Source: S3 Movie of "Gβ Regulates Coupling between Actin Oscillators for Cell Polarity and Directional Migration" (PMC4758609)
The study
The authors built a drug-inducible system to remove the G-protein subunit Gβ quickly from its site of action in living Dictyostelium cells, and ask what this does to the actin cytoskeleton, cell polarity and directed migration.

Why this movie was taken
To follow the same cells before and after the drug. The cells lack their own Gβ and instead express FRB-RFP-Gβ, an FKBP-tagged calnexinA anchor in the endoplasmic reticulum (not shown), and LimE-GFP, a reporter of dynamic F-actin. Rapamycin links FRB to FKBP and is meant to pull Gβ onto the anchor. Left panel ("F-actin"): LimE-GFP. Right panel ("Gbeta"): FRB-RFP-Gβ, same field. Each image is one confocal slice. 1 µM rapamycin is added after frame 300 (300 s), labelled "+RAP". Recorded at 1 frame per second; the file seems to contain repeated frames, so file frame numbers may not equal seconds. No clock or scale bar is visible in the frames seen.

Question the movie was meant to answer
Do the distribution of Gβ and the level and location of F-actin change after rapamycin, and if so how and when?

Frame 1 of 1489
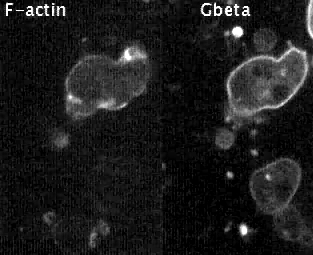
These Dictyostelium amoebae carry Gβ mainly at the plasma membrane, where, with Gγ, it forms heterotrimers with Gα subunits. In Dictyostelium generally, chemoattractant receptors free Gβγ from Gα, and Gβγ signals through Ras and other effectors to actin nucleators such as SCAR/WAVE and Arp2/3. Actin can also assemble spontaneously without a stimulus, so how much that basal activity needs Gβ is an open question here. Rapamycin should clamp FRB-RFP-Gβ onto the ER anchor, testing this within minutes in the same cell.

Before the drug, the large cell has Gβ in a nearly continuous, fairly even rim, with weaker signal inside that probably combines a cytosolic pool and some endomembrane. Gβ therefore does not mark a front. F-actin, by contrast, is local: LimE-GFP is brightest in a protrusion at one end, with further patches along the opposite margin and near the other end, above a thin cortical line. The cell seems to be running several competing protrusions or macropinocytic cups rather than one stable front, though a single slice cannot separate these. A neighbouring cell has a weaker Gβ rim and almost no LimE signal, probably from low reporter expression, so the large cell must carry the actin comparison.

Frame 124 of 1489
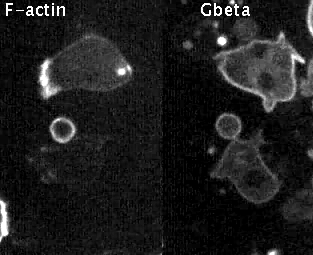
Before rapamycin, the large cell keeps starting and dismantling actin protrusions, so its F-actin is dynamic while Gβ stays spread around the membrane. LimE-GFP marks three separate ruffles by frame 42. These spread toward one another until ruffles line most of the margin from about 52 to 61, so widespread edge assembly is possible without the drug. One side then clears, and by frame 83 LimE outlines a dark-centred structure at one end, probably a macropinocytic cup or folded ruffle. Only small corner patches remain at frame 103, and now a strong front stands opposite a bright spot. This rise and fall over tens of frames probably reflects local bursts of Arp2/3-driven assembly followed by disassembly, with no lasting polarity.

The Gβ panel refreshes only about once a minute, so its current outline matches the cell at frame 63. In that matched pair, Gβ also lines actin-poor membrane, so its presence alone does not set where actin assembles.

The small round body keeps a steady LimE ring and a Gβ rim; it is probably a rounded cell or fragment with a quiet cortex.

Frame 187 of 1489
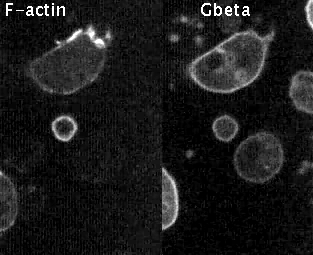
Still before rapamycin, the large cell appears to carry one actin structure from open ruffle to closed cup. Its front at frame 124 folds into a LimE-GFP-lined, dark-centred pocket by frame 135, shrinks to a small ring by 145 and is gone by 155. This is probably a macropinocytic cup closing and shedding its coat, although one slice cannot show that it sealed. New arcs then arise at both ends and along one flank by frame 166, and by 187 only one ruffled end stays strong. Competing Arp2/3-driven patches, with one temporarily winning, would explain this.

The refreshed Gβ image now matches the cell's outline. Gβ lines the whole rim, including the actin-poor flank, with no clear enrichment at the ruffle, which strengthens the earlier reading.

The weakly expressing neighbour has rounded up, and the cell at the field's edge has lost its bright actin ruffle. Rounding or brief actin loss alone therefore cannot later be credited to the drug.

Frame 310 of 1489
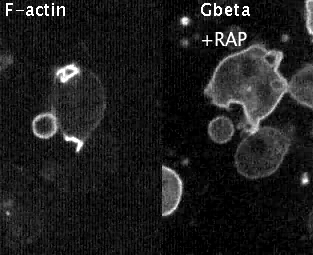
The large cell raises its macropinocytic activity before the drug arrives. Its actin is reduced to thin cortex and corner spots at frame 207, then by 228 LimE-GFP arcs edge two lobes around a deep concavity, and by 249 there are two bright rings on the opposite flank plus broad ruffles. Gβ in its matching image lines both compartments inside those rings, one more weakly than the rim. They are therefore probably cups or newly internalised macropinosomes whose membrane came from the Gβ-bearing surface. Most of the actin on that flank is gone by 289, consistent with rapid coat disassembly.

Rapamycin has now just been added, and the cell still has a new LimE-lined pocket at one end and a strong ruffle at the other, so actin assembly continues at this earliest time. The Gβ image has not refreshed since frame 249, so its intact rim is pre-drug and says nothing yet about relocation. The large baseline swings mean that only a sustained actin loss would point to the drug.

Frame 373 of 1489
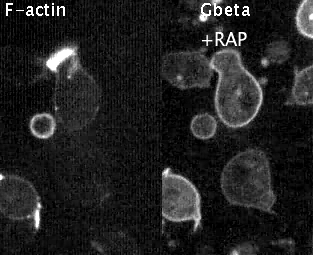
Actin assembly is still vigorous shortly after rapamycin, so any Gβ trapping so far has not stopped it. The large cell's pocket becomes a dense LimE-GFP mass by frame 321, then a shrinking internal cluster that is gone by 341, probably a cup closing or collapsing and shedding its coat. New ruffles rise at both ends around 331 to 341. From about 352 the opposite end falls quiet, and one end builds a strong front on a necked lobe. This could be one Arp2/3-driven front outcompeting the others, but such swings also occurred before the drug, so it cannot be credited to Gβ loss.

Gβ, refreshed twice since the last note, still outlines the cell, and its rim stands out from the interior about as clearly as before the drug. It is fainter only around the actin-filled lobe, and no ER pattern is visible, so relocation is not yet detectable. A second cell, near the field edge, also extends an actin-rich protrusion while its membrane retains Gβ. Both cells are therefore still testing actin with much of their Gβ in place.

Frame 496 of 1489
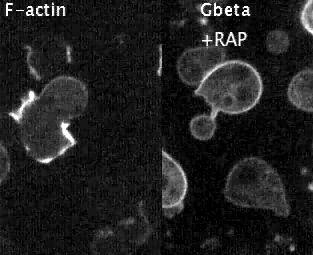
The large cell directs its actin front at the small round body beside it and appears to take it in, while much of its Gβ is still at the plasma membrane. Its front folds into a LimE-GFP-lined pocket at frame 393, rebuilds along the neighbour by 414, then swings to the body by 436. By 460 to 466 actin arms reach around the body, whose own LimE ring is still distinct, and by 469 dense actin hides that ring. At 475 to 481 a lobe occupies the spot with a dense, dark-centred LimE mass inside; by 490 this is gone and new fronts edge both flanks. This is probably a phagocytic cup that closed and shed its actin, although re-fusion of an attached fragment, suggested by the Gβ-lined neck, or displacement out of the slice is possible.

The one new Gβ image matches frame 436. It shows a strong rim, a neck joining cell and body, and faint Gβ along the actin-rich front. A second round body, out of focus elsewhere in the field, is also visible in Gβ and is not the one being engaged.

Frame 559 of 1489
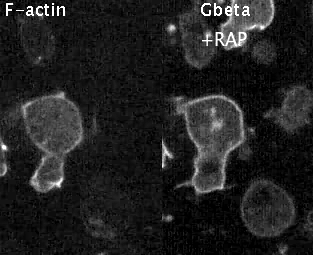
The large cell sheds most of its actin fronts while much of its Gβ remains at the plasma membrane. LimE-GFP marks strong arcs on opposing margins through frame 527, then one dense mass by 538. By 549 a smoother body carries only thin cortex and small tags, and by 559 a narrow-necked lobe has modest actin at its corners. The cytoplasm looks brighter as the fronts vanish, probably because disassembling filaments release LimE. This could be an early effect of Gβ capture, but similar lulls occurred before the drug, so persistence is the test.

Two new Gβ images match the cell near frames 496 and 559. Both keep a rim, faint along the first one's actin-rich front, but show bright internal patches. These could be Gβ gathering on endomembrane or ingested material, since the first lies near where the small body disappeared; they do not form a clear ER pattern. That body is absent as a separate rim, which supports uptake or fusion over displacement.

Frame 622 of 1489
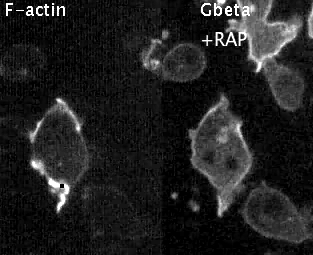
The large cell ends its actin lull and rebuilds strong fronts, so the actin loss at frame 559 was a pause rather than the start of a sustained response to Gβ capture. The necked lobe merges back into the body by frame 580, as LimE-GFP marks small patches around the cortex. By 601 two patches have grown, by 611 dense arcs line opposite flanks and both ends, and by 622 a thick ruffle runs into a narrow extension. The cytoplasm dims as these arcs form, which fits LimE moving from a soluble pool onto new filaments. Several sites still compete, probably through local Arp2/3-driven assembly.

Gβ, newly refreshed and matching the cell now, remains at the membrane, but the rim is less distinct against a brighter interior containing patches and dark, probably vacuolar, spaces. This would fit partial capture on endomembrane, although a change of slice could contribute and no clear ER pattern is visible. Actin assembly therefore persists even if some Gβ has moved.

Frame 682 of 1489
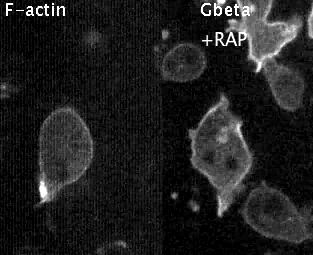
The large cell carries its actin-rich front through what looks like a complete macropinocytic cycle, then falls quiet again. The ruffle of frame 622 folds into LimE-GFP-lined rings by 632 and divides into two compartments by 642. By 652 these are a compact mass set inward from the cell margin, which shrinks to a spot at 662 and is gone by 672. This is probably one or two cups closing and shedding their coats, though a single slice cannot prove sealing. At the opposite end, a ruffle hollows into a cup by 642, then collapses to a thin edge by 662.

Only a smooth, pear-shaped body with a thin cortex remains, plus one bright patch at its tapered end. The cytoplasm is brighter, again consistent with LimE released from disassembling filaments. This second lull after rapamycin resembles the one at 559, so recovery or its absence remains the test. Gβ has not refreshed since 622, so this frame cannot tie the quieting to its relocation.

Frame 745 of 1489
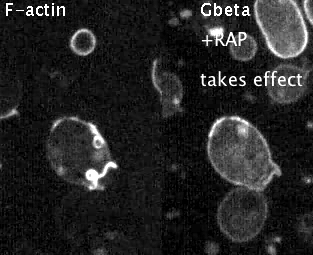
The large cell again recovers from its lull, building fronts at separate sites, so its second post-rapamycin quiet spell was also temporary. Its actin-rich tip thickens by frame 693, and a new ruffle erupts from the opposite basal corner by 703. By 724 both corners and one flank hold LimE-GFP-lined pockets, while the cytoplasm dims. One corner then shrinks to a fading spot, as a closing cup would, while the other two sites keep small rings and a thin actin arc spreads along the cortex.

The authors' "takes effect" caption appears by frame 724, but Gβ still forms a clear rim at 745, including along the new protrusion. The interior is also bright, so partial capture is possible; the LimE rings have no clear Gβ counterpart, unlike those at 250 before the drug. Arp2/3-driven assembly is probably still strong here.

A small round body with a LimE ring and Gβ rim comes into focus nearby. It lies where Gβ had already shown an out-of-focus round body, seen alongside the other one at 436, so it is probably a different body and does not argue against uptake.

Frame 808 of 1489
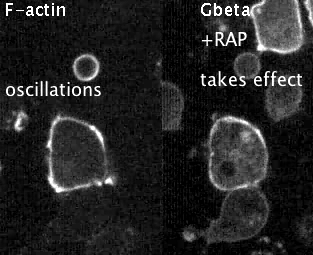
The large cell begins to assemble and dismantle F-actin around most of its cortex in quick, regular cycles. Its cups condense into dense LimE-GFP masses by frame 755, the last shrinking to small rings by 781 and gone by 787, as closing cups shedding their coats would. Meanwhile F-actin lines most of the rim of a rounder cell at about 780, again at 791 and again from 802 to 808, and between these peaks the cortex fades and the cytoplasm brightens. LimE is thus probably exchanging between cytosol and filaments across the cell, while the small body's steady ring argues against focus drift.

The spacing of about 12 to 14 frames, roughly as many seconds, was not seen before the drug or in the first minutes after it. It begins about 460 frames after rapamycin. Coupled signalling and cytoskeletal networks can synchronise into whole-cell oscillation in Dictyostelium when their thresholds are altered (PMC6413885); weaker Gβ signalling might let the cortex do so here. Newly refreshed Gβ still lines the rim, but the interior is patchy and bright, so capture looks partial at most.

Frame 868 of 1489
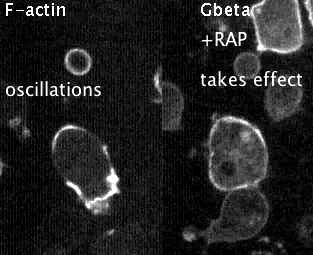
The large cell now couples a repeating cortical actin cycle to a persistent actin-rich front. Away from the front, cortical LimE-GFP fades and the cytoplasm brightens near frames 815, 828, 843 and 858, and F-actin returns around much of the rim near 821, 836, 850 and 865. With the peak near 806, this gives a period of about 15 frames. LimE probably exchanges between cytosol and newly assembled filaments, and the small body's steady ring argues against fluctuating focus or illumination.

At one end, assembly keeps its own course: ruffles gather into a dense mass by 829, fold around a small ring by 832 to 838, which shrinks, and then a broad front rebuilds while further compact masses fade inside it by 859. These are probably closing cups. Arp2/3-driven assembly therefore probably continues there beside the oscillating cortex, so the two modes can share one cell. Gβ has not refreshed, so how much membrane Gβ remains during these cycles is unknown.

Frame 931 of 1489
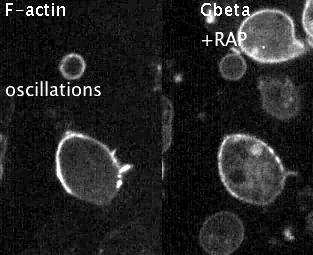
The large cell loses its persistent front while its cortical actin keeps cycling. The front folds by frame 879, forms a convoluted LimE-GFP loop by 889 and an inset mass by 899, then is gone by 910 apart from a small tag, as a closing cup shedding its coat would be. No comparable ruffle replaces it, and the cell rounds into an ovoid.

At the rear, bright caps peak near 883, 901 and 917, with a broader rim by 930, so a cycle takes about 13 to 18 frames. Between peaks the cortex thins and, most clearly at 922, the cytoplasm brightens. The first cap gives way to a flank arc by 889, whereas at 910 a flank patch comes first and cap and rim fill in after it. Assembly therefore travels along the cortex as waves, but without one fixed direction.

Gβ, refreshed twice, first shows a rim weak around the front lobe, then a thinner, slightly beaded rim beside a bright, patchy interior. In the second image it lies under the actin-rich cortex as well, so cortical assembly does not displace it. Partial capture is plausible, but much Gβ remains at the membrane.

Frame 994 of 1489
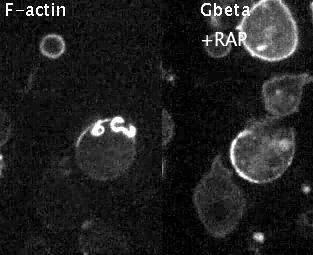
The large cell passes through four more cortical cycles, then concentrates its F-actin in a new local front. LimE-GFP lines most of the rim near frames 946, 958, 972 and 985, and fades near 940, 952, 964 and 977 while the cytoplasm brightens, so the cycle takes about 13 frames. The small body blurs from 952 to 961, so focus adds uncertainty to that fade, but its sharp ring at 940 and 964 supports real disassembly.

From about 955 one end carries extra actin that does not clear with the rest of the cortex. It folds inward by 967, grows a ruffle by 979, and at 994 carries dense, looped ruffles, probably forming cups, while the opposite cortex is almost bare. A site that escapes the shared cycle may thus grow into a front, and it may compete with the cortex for actin or nucleators. The front loss at 931 was therefore temporary.

Newly refreshed Gβ is strong on the actin-poor rim but weak around the ruffled front, with a bright internal patch nearby. Membrane Gβ persists, so these oscillations do not require its complete removal.

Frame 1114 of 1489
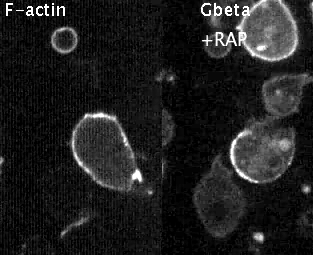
The large cell trades its ruffled front for a cortex that carries most of its F-actin and resumes a regular cycle. The looped ruffles condense by frame 1014 into a dense LimE-GFP mass with a thin projection, probably a collapsing or closing cup. By 1034 only a separate-looking cluster lies just outside the rim, perhaps a ruffle remnant joined to the cell outside this slice. An arc returns on the opposite flank while the mass is still bright, which weakens my suggestion that the front starves the cortex of actin.

Once the mass has shrunk, F-actin surrounds most of the cell near 1024, 1039, 1055, 1072, 1085, 1097 and 1110, a mean period of about 14 frames, and between these the rim thins and the cytoplasm brightens. Most of the margin rises and falls together, with small spikes at the peaks, so the cortex now behaves more like one synchronised oscillator than a set of competing fronts. The cell elongates from about 1084, and by 1114 a near-continuous cortex surrounds a tapered cell with one bright knob, which may be a weak front or a retracting tail.

Gβ has not refreshed since 994, so this shift cannot be tied to its relocation.

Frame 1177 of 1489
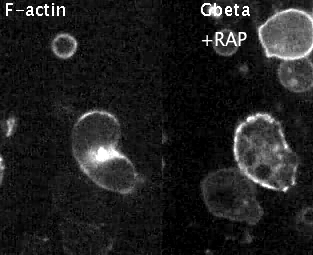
The large cell runs four more cortical actin cycles while one flank bends inward. The knob of frame 1114 has faded by 1123, and near-complete LimE-GFP rims then appear near 1129, 1142, 1154 and 1168. The rim fades and the cytoplasm brightens near 1123, 1135, 1148, 1161 and 1174, so each cycle takes about 13 frames. The small body keeps a sharp ring throughout, so LimE probably leaves disassembling filaments for the cytosol and returns.

A diffuse LimE glow inside the concave flank comes and goes with the rim, at about 1138, 1153 and 1166, and by 1177 it is a dense mass at the waist while much of the cortex is thin. Because it mostly pulses with the cortex, it is probably cycling cortex seen face-on where the membrane folds above or below the slice, rather than a closing cup; one-sided furrowing is less likely.

Gβ, refreshed once near 1117, forms a strong and now clearly beaded rim around a patchy interior with dark, probably vacuolar, spaces. Capture therefore still looks partial, and the image predates the waist mass.

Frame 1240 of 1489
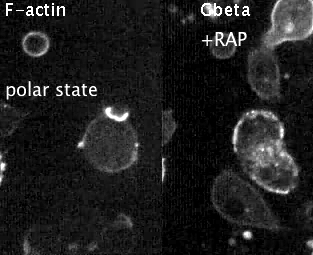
The large cell leaves the cycling cortical state and packs its F-actin into a few competing fronts, which the authors label the "polar state". The waist mass is already gone by frame 1180, which fits cortex seen face-on that faded with the cycle. Thick LimE-GFP cortex returns at both ends near 1186 and along the convex flank near 1200, and then the cycling stops: from about 1210 the cortex stays thin and the cytoplasm steady while fronts persist. A ruffle starts at one corner by 1195, and a bright internal dot, gone by 1210, may be an actin-coated vesicle. Two dense fronts dominate at 1210. One fades by 1229; by 1240 the other has shrunk to a spot, while a crescent, probably an open cup, grows beside it. The cell meanwhile rounds up as one body, so furrowing toward division is unlikely. Polarity here is short-lived, probably through local Arp2/3-driven assembly with positive feedback, and while it lasts the fronts seem to suppress the cortical oscillation.

Gβ, matching the cell near 1180, keeps a beaded rim at both ends, weaker at the waist beside bright internal puncta. These may be captured Gβ or endocytosed membrane. The image predates the fronts, so it cannot show whether Gβ shaped them.

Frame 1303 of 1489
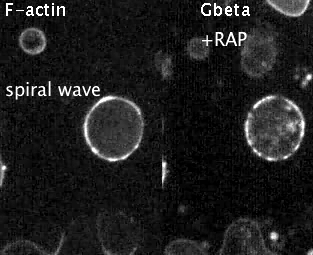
The large cell turns its one strong front back into moving cortical actin, which the authors label a "spiral wave". The cup folds into a dense LimE-GFP mass by frame 1251, with the remaining cortex almost bare, and shrinks by 1264. An arc then spreads from the former front along one adjacent side by 1270 and is gone by 1273. A second starts on the other flank at 1279, moves over its shoulder by 1285 and crosses the former front site by 1291, travelling the same way round the margin as the first. The cortex is faint at 1294; assembly restarts on that same flank at 1297 and a nearly complete rim forms by 1300 to 1303. Two consecutive passes in one direction suit a rotating wave of assembly followed by disassembly, though the third spreads nearly all round at once and one slice cannot show the wave's path over the whole surface.

Gβ, refreshed near 1243, is strong in thick segments beside the cup but weak along it; the image matching 1303 again has a beaded rim. Rapamycin could be holding Gβ where ER is drawn against the plasma membrane: in the paper's movie with a visible anchor, rim Gβ likewise breaks into segments that come to coincide with anchor. Rim persistence therefore does not prove Gβ is free to signal.

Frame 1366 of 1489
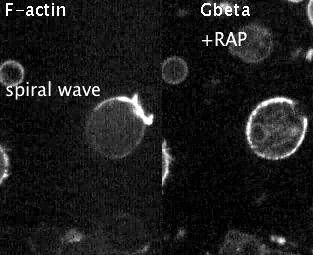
The large cell sends repeated actin waves along its cortex, and then a strong local front takes over. The near-complete LimE-GFP rim of frame 1303 withdraws to one flank by 1306. Assembly then appears on the opposite flank by 1312 and moves toward the base by 1321; from 1324 to 1330 an arc runs back up that flank to the far shoulder, reversing direction. The cortex is almost bare at 1336. A weaker arc lights the first flank at 1339 to 1345, and a basal arc appears at 1351 and spreads to that flank by 1363. Meanwhile a shoulder swells from 1351, brightens by 1357, and by 1366 has built a dense, spiky ruffle. Passes recur about every 13 to 15 frames, close to the period of the earlier whole-cortex cycle, but their changing direction means steady rotation is not shown; a wave crossing the cell in three dimensions could look like this. The small body keeps its ring apart from brief blurring near 1309, so most of these losses are real disassembly.

Newly refreshed Gβ has a bright rim with a sharp gap at the ruffle. Before rapamycin, Gβ lined such structures, so this supports capture at ER–plasma membrane contacts, with dense front actin probably excluding ER. Front assembly thus seems not to need concentrated local Gβ.

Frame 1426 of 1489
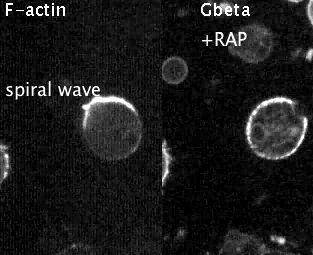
The large cell runs its cortical wave alongside a strong front, and the wave continues after that front collapses. The ruffle swells by frame 1376, begins to break up by 1387, and by 1405 is a faint remnant with a diffuse glow inside, probably a cup or folded ruffle shedding its actin. Meanwhile cortical F-actin lies beside the ruffle from 1369 to 1375 and lights the opposite flank by 1384 to 1390. From 1393 to 1402 another arc travels along that flank from one shoulder to the base. At 1405 most of the cortex is thin and the cytoplasm bright, while the small body keeps its ring, so LimE has probably left disassembled filaments.

Two ruffles and separate arcs then appear at 1408 to 1414, and by 1426 one thick, spiked arc caps one side. Cortical bursts near 1372, 1387, 1399, 1414 and 1426 keep the interval of about 13 to 14 frames, so the clock persists although the pattern switches between a travelling arc and several sites firing together. Despite these strong bursts the cell stays round, perhaps because no site stays dominant.

Gβ has not refreshed, so whether its gap closed with the ruffle is untested.

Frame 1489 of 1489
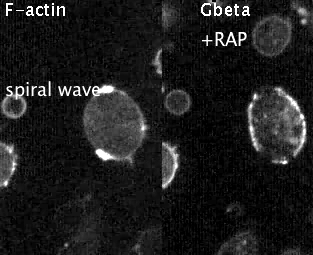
The large cell ends the movie in its strongest cortical oscillation, so F-actin is still being assembled and dismantled on a large scale after rapamycin. After a bare stage at 1429, LimE-GFP rings nearly the whole margin near frames 1438, 1452, 1466 and 1479, and fades near 1445, 1459, 1472 and 1486 while the cytoplasm brightens, a period of about 14 frames. Most of the margin rises and falls together, which suits near-synchronous oscillation better than one circulating wave in this slice, although the "spiral wave" caption remains. By 1489 two dense patches at opposite ends are strong, probably the start of another burst.

Gβ closed its gap after the earlier ruffle, giving a beaded, complete rim near 1429, and new gaps now match the two dense patches. Cortical actin spares Gβ, whereas dense fronts exclude it, perhaps by displacing ER contacts. The anchor is unseen, so rim Gβ may be captured, and one cell cannot establish that Gβ loss causes the oscillations.

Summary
Gβ normally works with Gγ at the plasma membrane, linking receptors to actin regulators. Before rapamycin (to about frame 300), the large cell repeatedly built and dismantled competing F-actin fronts, probably through Arp2/3; several folded into pockets that look like macropinocytic cups. Gβ lined the whole membrane, including actin-poor regions, so its presence alone did not set where actin assembled. After rapamycin, this pattern continued for several minutes, with brief actin lulls at 559 and 682 that recovered and probable uptake of a small round body near 470.

From about 760, F-actin began to assemble and disappear across much of the cortex with a period of about 14 frames (roughly 14 s), most regularly from 760 to 1200 and again from 1430. Local fronts coexisted with the cycle (829, 868) or interrupted it (994, and the polar state of 1210 to 1240). From about 1264 to 1426 similar intervals appeared as travelling arcs that changed direction. Late Gβ formed a beaded rim over a patchy interior, with gaps beside dense fronts.

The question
Largely yes, with limits. F-actin is not abolished: its location and timing change, from irregular local fronts (1, 124, 310) to recurrent cortical assembly mixed with fronts (from about 760). The regular cycle was not detected before the drug or in the first minutes after it, and it appeared about 460 frames, near 7.5 minutes, after rapamycin. Actin at any one site swings too much to show a net change in level. Gβ also changes, from a smooth rim (1) to one slightly beaded at 931 and clearly beaded by 1117, with gaps at fronts (1366, 1489). Its onset is unclear because Gβ refreshes only about once a minute, with none between 994 and 1117. The anchor is unseen here, but in the paper's anchor movie rim Gβ breaks into segments that come to coincide with anchor, so a bright rim can be captured Gβ. The paper's time-stacks show bright cortex-wide bands with rapamycin and only faint ones in an unsequestered cell. That supports the link, but these are single cells, and no rapamycin control without an anchor was examined.

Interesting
First, Gβ disappears beside dense fronts (1366, 1489) but remains under cortical actin (931), and one gap closed by 1429. Dense front actin may push ER contacts off the membrane. The gaps are clear; the mechanism is a moderate-confidence guess. Imaging the anchor, Gβ, actin and a membrane dye together, with and without rapamycin, would test it.

Second, the cytoplasm brightens with LimE each time cortical actin fades (about 785, 796, 1123, 1459) and dims as it returns, yet this rhythm is lost while fronts dominate at 1210 to 1240. LimE is probably exchanging between filaments and cytosol, and fronts may capture a shared activator or actin pool that otherwise synchronises the cortex. I am fairly sure of the exchange, unsure of the coupling. Triggering one local front with light-activated Rac or Ras during the cycles would test whether it stops them.

Third, small round bodies keep a steady LimE ring, and the ring shows no cycle while the large cell oscillates. The later body is probably not the one engulfed near 470, because both were visible at once earlier. Such bodies may be too small to oscillate, lack key regulators, or be dying; confidence is low. Viability staining and oscillation measurements in cells and fragments of different sizes would separate these.

